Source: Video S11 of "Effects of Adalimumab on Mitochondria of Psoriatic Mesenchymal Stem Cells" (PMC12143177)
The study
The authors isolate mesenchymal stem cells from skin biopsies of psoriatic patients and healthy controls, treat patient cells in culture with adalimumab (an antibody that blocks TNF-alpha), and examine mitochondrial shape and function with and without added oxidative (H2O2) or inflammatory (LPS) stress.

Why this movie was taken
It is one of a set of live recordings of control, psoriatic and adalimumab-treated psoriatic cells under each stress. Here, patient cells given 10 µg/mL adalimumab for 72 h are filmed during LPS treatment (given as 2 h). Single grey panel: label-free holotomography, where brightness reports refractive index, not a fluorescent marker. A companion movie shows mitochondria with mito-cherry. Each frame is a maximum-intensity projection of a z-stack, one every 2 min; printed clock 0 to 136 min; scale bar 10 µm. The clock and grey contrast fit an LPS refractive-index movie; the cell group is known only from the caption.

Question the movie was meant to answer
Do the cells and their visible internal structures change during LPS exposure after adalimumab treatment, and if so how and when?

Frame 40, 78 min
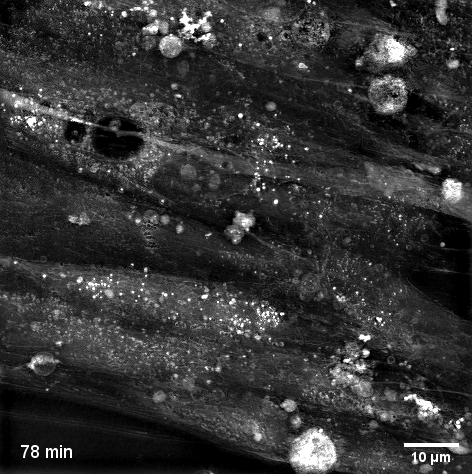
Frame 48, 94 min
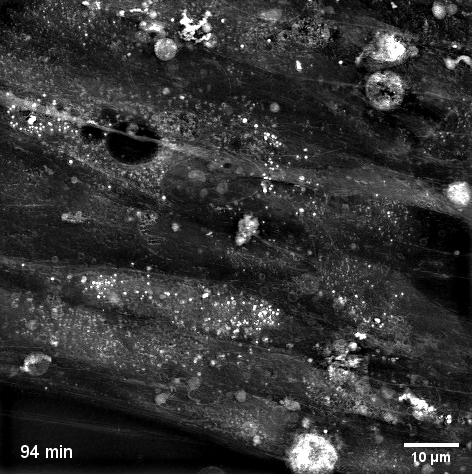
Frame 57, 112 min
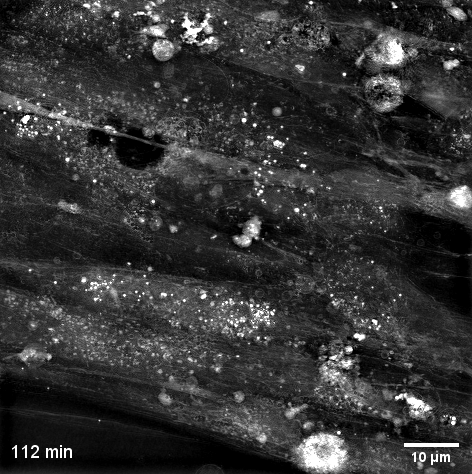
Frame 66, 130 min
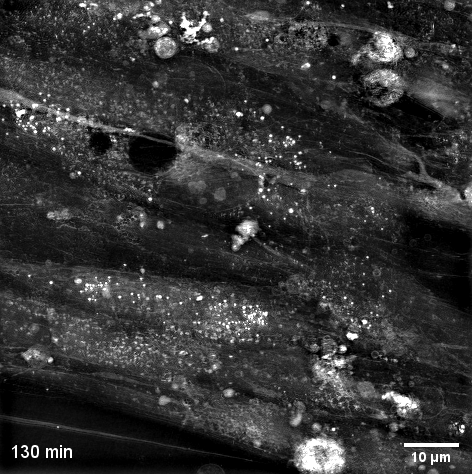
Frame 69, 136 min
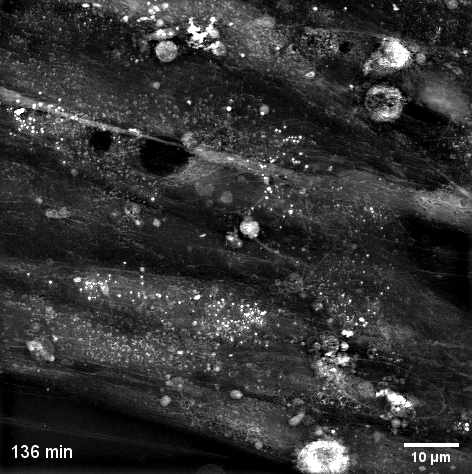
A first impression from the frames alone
The same rounded body may send out and pull back thin processes twice, so it may be a living small cell or motile fragment. Seen: a sheet beside this body spreads from about 70 to 78 min and collapses into it by about 92. From about 106 min a strand and then a Y-shaped process converge on the same body, release near 124-126 and withdraw toward it by about 134. Inference: two cycles of probing and retraction from one anchor fit a rounded cell trying to respread, a motile cytoplast or a different small cell type, rather than inert debris. The notes treat the episodes separately.

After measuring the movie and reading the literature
Moving cell edges near a rounded body
A thin sheet and later a branched strand do move toward a dense rounded body, but in neither of the two episodes is the process seen growing out of that body, and in the control LPS movie a similar body is simply touched and carried along by another cell's edge.

In this culture of adalimumab-treated psoriatic stem cells under LPS, two movements happen beside a small dense body at the right edge. The first reader joined them: one body, probably alive, that twice sends out and pulls back a process. Both movements are real. In neither of the two is the process seen growing out of the body. The deciding test, the original z-stack, is not available.

At 72-78 min a thin angular sheet appears over an elongated cell, its far edge about 14 µm from the body. It draws in at about 1.1 µm/min and meets the body at 88-90 min. From 70 to 84 min the strip beside the body is no brighter than in 20 baseline frames, so no bridge is seen. Meanwhile the body shifts about 3 µm right relative to the cell under it, away from the sheet, then returns.

At 100-120 min a line appears, thickens into a Y and slides right. It ends in a separate bright knob, and at 124 min brightness falls to background before the body. The body then drifts out of the picture and is gone by 134 min, so the second withdrawal into it cannot be seen.

Video S3, the control LPS movie, gives one positive control. A dense body barely moves for an hour until a lamellipodium from a visible cell touches it. It is then carried about 28 µm toward that cell, with the process sticking out on both sides. Such transport on moving cell edges is well known from beads on fibroblasts.

Some evidence goes the other way. The sheet merges with the body's outline and leaves no residue. Afterwards the body is 14% larger (289 to 329 px²), a gain worth roughly a fifth of the sheet's brightness. After the first episode it returns to its place, unlike the S3 body. A dark halo around dense objects could hide a thin link. No parent cell is in view.

I therefore favour, as inference, a neighbouring thin cell whose lamella and tail sweep past a loosely attached remnant (about 55%), with a living fragment next (about 28%) and a ruffle of the cell below third (about 14%). None of six other dense bodies in this field shows a comparable sheet in sampled frames.

The text I read and Figures 1-4 do not mention these events. Figure 4a's roughly 30% SYTOX-positive cells make dead remnants expected. One body in one field says nothing about LPS or adalimumab.

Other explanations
1. Living small cell or cytoplast that extends and retracts (first reader), about 28%. For: the sheet collapses onto the body, its outline deforms at 90 min, it is 14% larger afterwards, and it rounded up earlier. Against: 0 of 2 processes seen growing out of it; no bright bridge before contact in episode 1; separate knob in episode 2; body out of frame at the end. An immune cell is less likely because the cultures are shown as CD45/CD14 negative in bulk (Figure 1a), though rare cells and treated cultures are not covered. Lack of mito-cherry is not evidence; only one cell is labelled.
2. Dorsal ruffle of the MSC beneath, closing by chance at the body, about 14%. For: it lies within that cell's width and brightens as it contracts. Against: it has an angular corner and a spike across the cell edge, and the body is displaced.
3. Projection, focus or display artefact, about 3%. Against: smooth motion over 8 or more frames, stable background.
4. LPS or adalimumab effect: untestable; one body, one field, no untreated movie.

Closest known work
Nearest opened: PMC5299216. Coated 1 µm beads bound to 3T3 lamellipodia move rearward at 46.6 ± 23.3 nm/s (about 2.8 µm/min), as fast as actin. Same: an object on a moving cell edge is carried by that cell. Differs: S3 transport is about five times slower, and in S11 the carrier is inferred. What is left as new: only the setting (a label-free view of dense bodies in psoriatic MSC cultures), no new principle.
PMC11683143 (opened): commentary on hair-follicle stem cells clearing apoptotic cells; loosely related, no engulfment shown here.
Search abstracts only, not opened: PMC7500557 (enucleated cells; earlier work suggests the nucleus may be dispensable for migration), PMC5206284 (model of moving lamellipodial fragments), PMC5481797 (circular dorsal ruffles).

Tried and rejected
Mito-cherry at the body (S12): zero, but so is background, and only one cell is labelled. Body area during 80-86 min rose before contact, so I replaced it with a before/after comparison away from the frame edge, which went partly against my reading. Automatic sheet slope in a check rejected (false edge at frame 45). Frame-difference activity near the body versus control MSC: 7.4 versus 8.5, so that corner is not more active overall. S7 as a second positive control: body moved about 115 px up in 52 min but the landmark box moved 76 px, so weak.

